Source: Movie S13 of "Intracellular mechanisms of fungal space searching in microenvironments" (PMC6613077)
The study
The authors grow the filamentous fungus Neurospora crassa in transparent microfluidic devices made of PDMS (a soft, clear silicone) and film living hyphae by time-lapse laser-scanning confocal microscopy. They ask how confining geometries affect hyphal growth, the Spitzenkörper (an assembly of vesicles at the hyphal tip) and microtubules.

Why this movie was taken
It belongs to the experiments on hyphae in tightly constraining channels that have lateral openings. A hypha grows along a vertical PDMS wall towards a channel intersection. Left panel: fluorescence of the dye FM4-64 (pseudo-coloured red), used in this study as the marker for the Spitzenkörper. Right panel: bright-field image of the same field, showing the hypha and the device. The study used a strain with GFP-tagged microtubules, but no GFP channel is shown here. No treatment other than the dye and the confinement is described. Scale bar 5 µm. The file has 50 frames; no clock is printed and the frame interval is not given in the material available.

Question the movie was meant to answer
How do the shape and growth of a hypha, and the dye signal inside it, behave where it meets a wall and a channel intersection?

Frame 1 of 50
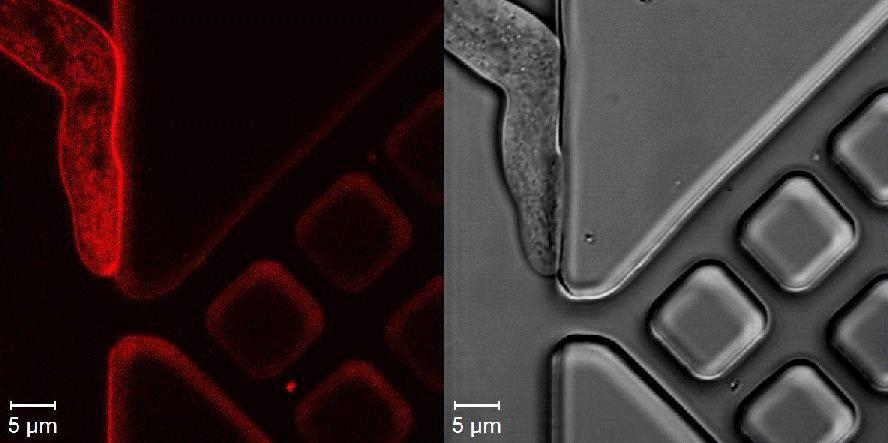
A single Neurospora crassa hypha is pushing its tip along a PDMS wall, a few micrometres short of the corner where the wall ends and a lateral opening begins. Hyphae elongate at the apex: turgor drives expansion, while vesicles carrying membrane and wall-building enzymes travel along the cytoskeleton to the Spitzenkörper, which distributes them to the tip surface. Its position therefore sets growth direction. FM4-64 enters the plasma membrane and, after endocytosis, labels internal membranes, including this vesicle cluster.

The hypha has already met the wall obliquely, bent and followed it, and it tapers toward a rounded apex. Dye fills the cytoplasm with mottled membrane signal, broken by darker patches that may be nuclei or vacuoles excluding it. The strongest apical signal sits off-centre, at the wall-side corner of the tip, consistent with a Spitzenkörper held against the obstacle, as if the hypha were still directed into the wall. The PDMS edges also hold dye, so the bright line along the contact cannot be read as membrane alone.

The experiment now asks what happens when that support disappears: an apex still aimed at the wall should turn into the opening, whereas one that had reoriented should continue straight across.

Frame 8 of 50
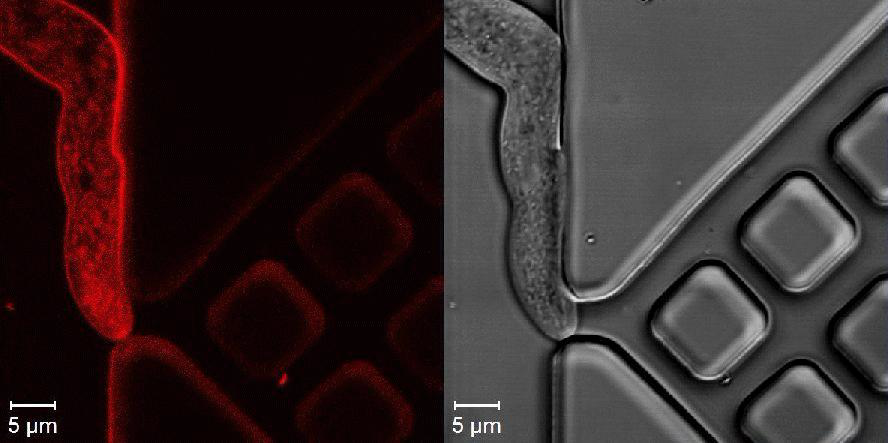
The hypha has grown past the end of the wall and its apex is edging into the lateral opening, which favours the first alternative: it was still directed into the wall. The tip advances about 7 µm, roughly 1 µm per frame, with no obvious pause as support is lost. The older bend behind it keeps its width of about 8 µm, while the tapered zone just behind the apex fills out from roughly 5 to 6 µm to over 7 µm. New wall therefore yields to turgor behind the tip as well as at it, and then stops.

Strong FM4-64 signal stays at the wall-side corner of the tip, condensing into a distinct spot around frame 5, just as the apex passes the start of the rounded corner. That is good evidence for an off-centre Spitzenkörper. From frame 6 the tip bulges toward that side, probably because vesicles are still being delivered there and the wall no longer blocks expansion. Mechanical release of a bent hypha could also contribute, but the unmoved older shaft makes growth the simpler explanation.

By frame 8 the spot is more diffuse, and the apex has reached the corner of the opposite PDMS block, apparently just touching it.

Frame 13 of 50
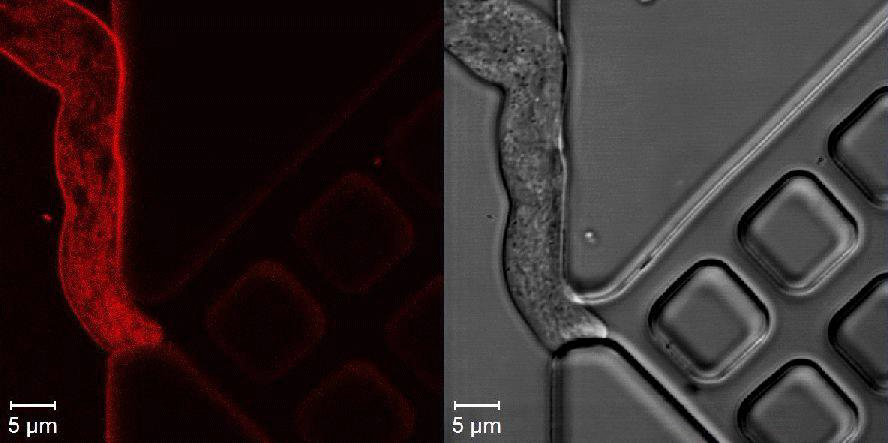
The hypha completes its turn into the lateral opening, and the opposite PDMS block now helps steer it. At contact, in frames 9 and 10, the strongest FM4-64 signal lies where the apex presses on the block corner. This suggests that the Spitzenkörper was briefly still supplying the obstructed face, although dye on the block edge adds to the brightness there. Advance slows to well under 1 µm per frame, then recovers to about 1 µm per frame by frame 13 as the apex slides around the corner and extends as a narrower, tapered tip over the block's shoulder.

The turn therefore no longer tests directional memory alone: the apex was already veering before contact, but the block closes off the straight path. Growth probably continues on the unblocked side as vesicle delivery shifts there.

The spot is lost abruptly at frame 11, as the apex slips off the block corner, and through frame 13 the apex holds only broad dye signal. The focus changes from frame 12, one frame later, so refocusing cannot explain the onset. The Spitzenkörper probably loosened during reorientation, though the tip itself may also have risen out of the optical plane while climbing over the corner.

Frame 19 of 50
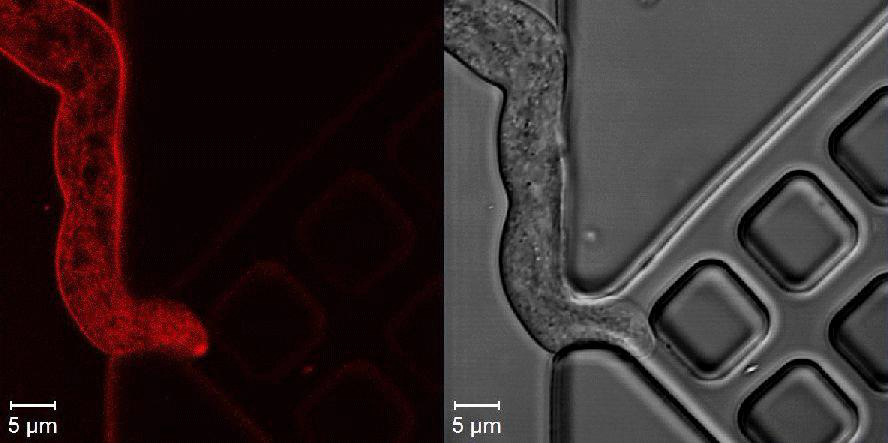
The hypha has re-established a compact growth centre and is extending through the opening toward the first square pillar. FM4-64 concentrates again at the extreme apex from about frame 14 and forms a sharp spot by frames 16 to 17. This is most likely the Spitzenkörper, so its loss around frame 13 was at most temporary. The tip's changing bright-field contrast means focus may still account for part of that disappearance.

The apex advances about 5 µm at a fairly steady 0.8 µm per frame, so the spot's return brings no burst of speed. Meanwhile the tapered tip broadens into a blunt dome as new hypha fills out toward the wall corner, consistent with turgor widening freshly made, still extensible wall once it has cleared the block.

The spot is again off-centre, now on the side nearer the opposite block, and the tip curves slightly that way. By frame 19 the apex reaches the pillar's edge with the spot facing the gap between pillar and block, so growth will probably be directed there.

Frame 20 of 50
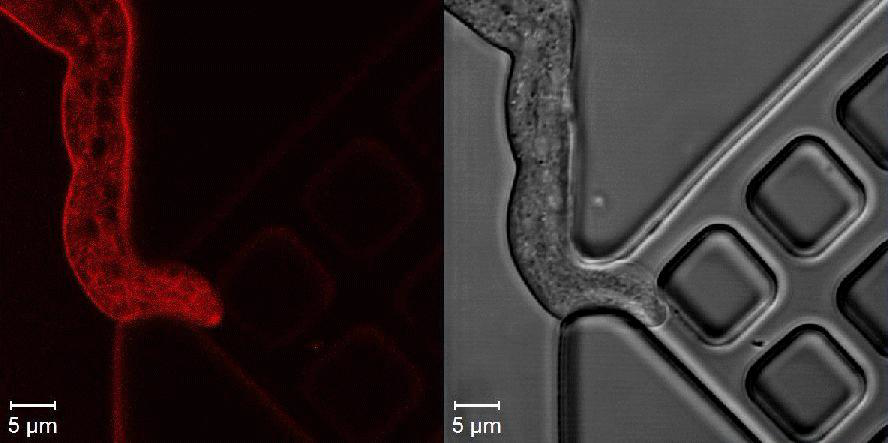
The hypha is entering the gap between the first pillar and the block, in the direction its growth centre was facing in the last note. The field was repositioned between these frames, so the upward jump of the whole cell is not movement. Measured against the pillar and block, the apex advances roughly 0.7 to 1 µm, close to its earlier pace, so reaching the pillar has not yet visibly slowed it.

The compact FM4-64 spot persists at the block-side corner of the tip and moves forward with it. The apical face beside the pillar stays slanted, and new extension goes diagonally along the gap. The simplest reading is that the Spitzenkörper keeps delivering vesicles to the unobstructed side while the pillar limits expansion on the other. One frame cannot show whether the spot leads the turn or the pillar is deflecting the tip, although the spot was off-centre before the apex reached the pillar.

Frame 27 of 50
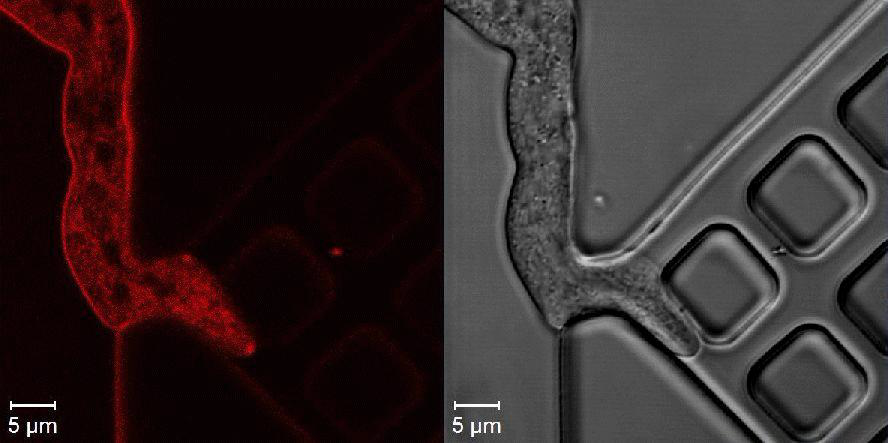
The hypha is growing down the gap between the first pillar and the block. Its apex advances about 5 µm at a steady 0.7 µm per frame, so the narrowing costs little speed. Growth follows the direction the FM4-64 spot faced before the pillar was reached, which strengthens the case that the Spitzenkörper helps set this course, though the parallel walls now guide it too. The spot softens around frames 21 to 23, most clearly in frame 21 where focus does not change, then is compact again at the extreme apex by frame 25, with no matching change in advance.

The tip stays slender and tapered, while darker patches, probably organelles, appear in the base of the new segment as cytoplasm fills in behind it. That base also widens, from about 7 to 8 µm across the junction, whereas the part between pillar and block is held to little more than 4 µm.

Roughly 13 µm behind the apex, the flank facing the other gap, between pillar and device wall, swells by about 1 µm into an angular shoulder. The widening hypha has no more room ahead, so recently made wall is probably yielding to turgor toward the open side; a branch may also be starting. A small dye spot sits on the shoulder in frame 27, but one frame cannot decide.

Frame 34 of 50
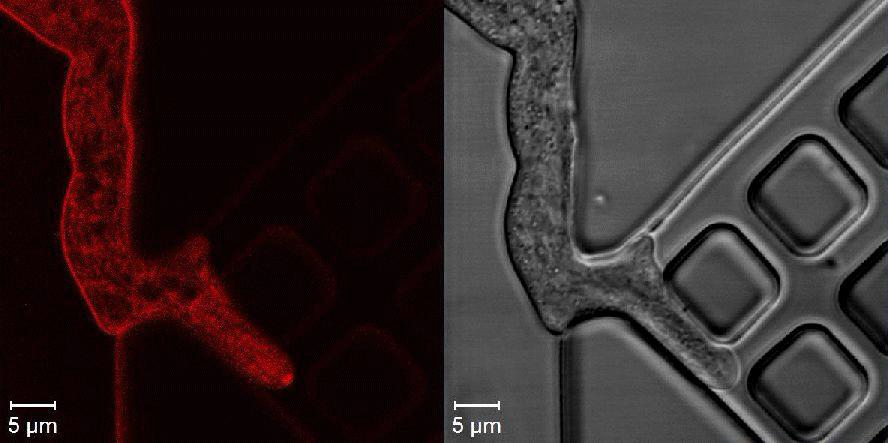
The hypha is now growing at two sites: the main tip leaves the narrow gap while the shoulder behind it becomes a lateral branch. Over seven frames the shoulder lengthens by about 2 µm into a narrow bud, pointing into the gap between the first pillar and the device wall. Such focused outgrowth goes beyond general yielding of the flank to turgor, so a branch is the better reading. FM4-64 marks the bud's tip as a small spot through about frame 29, then more diffusely, so a new Spitzenkörper is possible but not established.

The main apex keeps its own spot and advances about 5.5 µm, near 0.8 µm per frame, so the branch takes no obvious toll on it. In Neurospora, lateral branches typically arise without dismantling the parent Spitzenkörper, whereas apical branching disrupts it; this fits the former.

The segment between pillar and block meanwhile widens from about 4.3 to 5 µm and fills the gap. Subapical widening against walls on both sides may have pushed the shoulder out first, with polarised growth then taking over. In work on confined Neurospora, branching triggered by obstacles is likewise ascribed to turgor (PMC12109565), but nothing here reports pressure.

As it clears the pillar, the main tip widens from a taper into a blunt dome, much as it did after clearing the block.

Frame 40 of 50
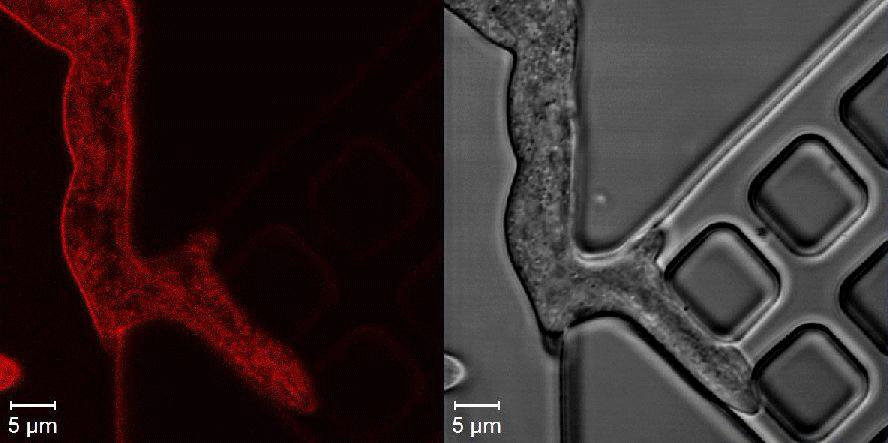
The main hypha meets the second pillar and stays in the gap beside the block instead of turning between the pillars. Its dome narrows into a slanted tip from about frame 37. It advances about 4 µm, dropping from about 0.8 to 0.6 µm per frame. Before contact the apex was veering slightly off the block, toward the pillar; from about frame 37 its path swings back along the block. The FM4-64 spot had lain near the midline, at most 0.4 µm to the pillar side, so contact probably redirected growth rather than any clear prior polarity. The spot vanishes in frame 35, when focus shifts, returns in frames 36 to 38, then is lost by frame 40 as the whole apex dims. That dimming suggests the tip leaving the optical plane, though loosening of the Spitzenkörper is possible.

The lateral branch is slow but continuous, adding 1 to 2 µm in six frames as a rounded knob leaning into the gap beside the device wall.

At the old outer bend, the edge begins to bulge around frame 36 and becomes a small protrusion along the other face of the block, gaining only 0.3 to 0.4 µm per frame. This may be another branch or turgor pushing the widened hypha past the corner.

A second strongly stained cell, probably a hyphal tip of unknown origin, enters the open channel from which this hypha came and extends about 2 µm into view.

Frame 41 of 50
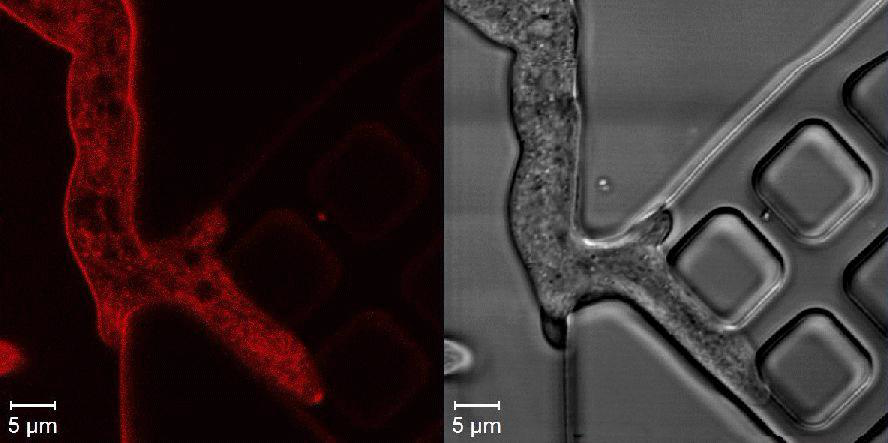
The hypha keeps extending its main tip through the narrow gap beside the second pillar, while both side outgrowths also enlarge. The field was repositioned and refocused between these frames, so the upward shift of the whole cell is not growth. Measured against the pillars, the main apex advances roughly 1 µm, so the slowing noted earlier is not deepening.

A compact FM4-64 spot is back at the extreme apex, most likely the Spitzenkörper. Because it returns with the change of focus, its fading up to frame 40 may have been partly optical; real regrouping of vesicles is still possible.

The lateral branch lengthens by about 0.5 to 1 µm, its dye-filled tip pointing along the device wall. The protrusion at the old bend appears to gain about 1 µm and is now a distinct rounded lobe. That makes localised growth more likely, but without a clear apical spot, it could still be turgor-driven bulging. The second cell does not visibly advance.

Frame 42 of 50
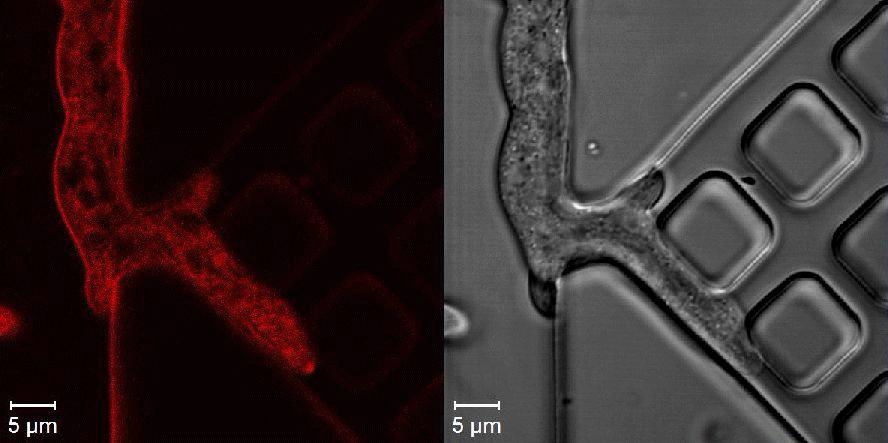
The main hypha extends by roughly 0.8 µm through the gap beside the second pillar, its typical pace, so confinement between pillar and block is still not stopping it. This is measured against the pillars, because the field was repositioned again. The apex remains narrow and rounded, and its FM4-64 spot is as compact and bright as a frame ago. With focus now similar in both frames, that makes a persistent Spitzenkörper more credible than an effect of refocusing.

Growth is unequal among the side outgrowths. The lateral branch gains at most about 0.3 µm, consistent with its slow pace so far, while the lobe at the old bend gains about 0.5 µm along the block's other face. The lobe contains dyed internal membranes but no distinct apical spot, so a young branch and turgor-driven bulging both remain possible.

The second cell advances about 0.8 µm, so its tip is alive and growing despite the previous frame's apparent standstill.

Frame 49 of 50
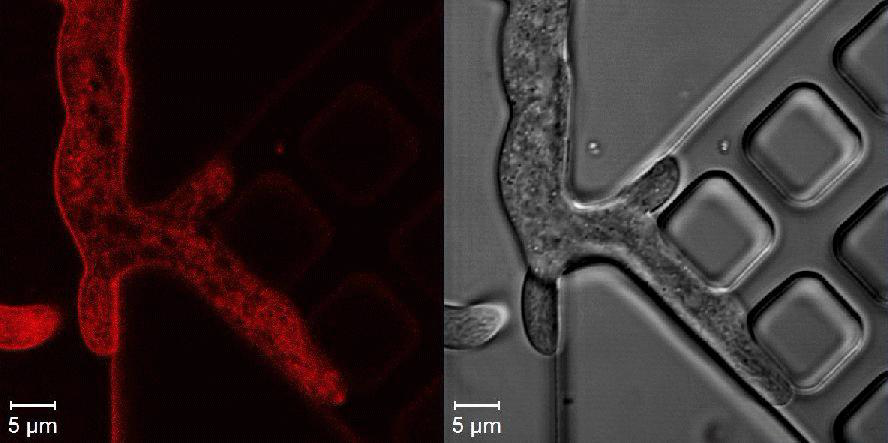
The hypha now explores three routes at once, because the lobe at the old bend has become a true branch. It elongates by about 4.6 µm along the block's outer face at a steady 0.65 µm per frame, up from 0.3 to 0.4 when it first appeared, and forms a round-tipped finger of nearly constant width. Sustained, directional extension requires continuing supply of wall and membrane, so polarised growth replaces simple turgor bulging as the best explanation. FM4-64 still shows no clear Spitzenkörper there. In other Neurospora cells one becomes visible only after elongation speeds up (PMC12387980), yet this branch already matches the parent tip's pace, so its vesicle cluster may be loose or out of focus.

The main tip advances about 5 µm through the gap, near 0.7 µm per frame, so feeding a second growing apex has no obvious cost. Its apical spot persists through frame 47, drops out in frame 48 as focus shifts, and is back in frame 49, so the Spitzenkörper was probably present throughout. The first lateral branch gains about 2 µm, more slowly, between pillar and device wall, and carries a small bright tip spot in frames 46 and 47 only.

The second cell extends about 4.5 µm and is about 2 µm from the new branch's flank. Its apex tilts slightly toward the branch's base in the last two frames, but steering by the other cell would be a guess.

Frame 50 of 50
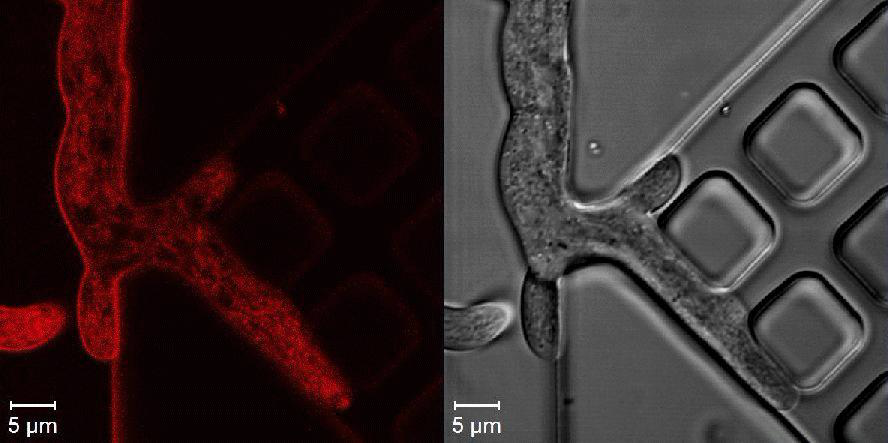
The hypha ends the sequence still growing on several fronts. The main apex advances about 0.8 µm through the gap beside the second pillar, and the branch at the old bend gains about 0.5 µm along the block's outer face, a difference too small to rank them from one frame. The first lateral branch gains at most 0.3 µm, near the limit of what one frame can show, but it has been the slowest throughout. Turgor is probably shared through the continuous cytoplasm, so its slower rate more likely reflects local vesicle supply and wall extensibility.

The FM4-64 spot at the main apex is unchanged from the previous frame, consistent with a Spitzenkörper still in place. At the junction, dye-excluding patches look elongated, possibly organelles drawn out by cytoplasmic flow into the new segments.

The second cell extends about 0.5 µm, its apex still tilted toward the base of the bend branch, leaving a gap of roughly 1.2 to 1.5 µm to that branch's flank. Whether they would avoid, touch or fuse remains unanswered.

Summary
A Neurospora hypha elongates at its apex: turgor expands the tip while the Spitzenkörper, the vesicle cluster marked by FM4-64, supplies new membrane and wall. Times are frame numbers, since no interval is given.

The hypha followed the PDMS wall with its strongest apical dye signal on the wall side (frame 1). When the wall ended, the tip swung into the opening (frames 5 to 8). It slowed against the opposite block, then slid around it (frames 9 to 13), losing its spot at frame 11. A compact spot returned by frames 16 to 17, and the tip passed between block and first pillar (frames 20 to 34), then beside the second (frames 35 to 50). It usually advanced 0.6 to 1 µm per frame, narrowing where squeezed and widening where released.

Behind the tip the hypha kept widening, to about 8 µm, and filled the junction. A shoulder visible by frame 27 became a slow lateral branch by frame 34. A protrusion at the old bend appeared around frame 36 and was a sustained branch by frame 49. The parent tip kept growing throughout.

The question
The movie answers the question partly. It clearly shows that the hypha follows the wall, turns into the opening when support ends, deforms locally at its tip and keeps extending (frames 1 to 13). Its path between the pillars and block (frames 20 to 50) lies within about 10° of its direction before the wall, as directional memory predicts, but the gap runs the same way. In another movie of this study, a hypha with a wall-side spot also turns at a corner with no opposite block, so the block is not required for the turn. The hypha here then branches while the parent apex continues (frames 27 to 50).

FM4-64 behaviour is less certain. The signal lies off-centre toward the wall, and the spot faces the gap entered next (frames 5, 19 to 27), suggesting that the Spitzenkörper helps set direction. At the second pillar the spot lay near the midline, and contact probably redirected the tip (frames 34 to 40). Some spot losses follow focus (frames 35, 40, 48), but those at frames 11 and 21 do not. With one hypha, no microtubule signal and no unconfined control, cause remains open.

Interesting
First, both branches arose where the hypha had bent around an obstacle and then widened until walls hemmed it in, facing unoccupied space. The study's legend links branching here to subapical width exceeding the channel, followed by bulging; local polarity set by bending or contact is an alternative. Confidence is low, with only two branches. Varying channel width and turgor while tracking a tagged polarity marker such as Cdc42 would test this.

Second, advance continued when the apical spot became diffuse (frames 11 to 13, 21). Tight vesicle clustering may matter more for direction than for speed. Confidence is low, because the losses were brief and the tip may have left the optical plane. Fast z-stacks with a tagged vesicle marker, such as chitin synthase, would separate these.

Third, a second cell approached the flank of the bend branch, its apex tilting slightly, and was 1.2 to 1.5 µm away and still growing when the movie ended at frame 50. This might be avoidance, attraction before fusion, or chance. Confidence is very low. Longer recordings of many encounters, including fusion-defective mutants such as Δso, would distinguish them.

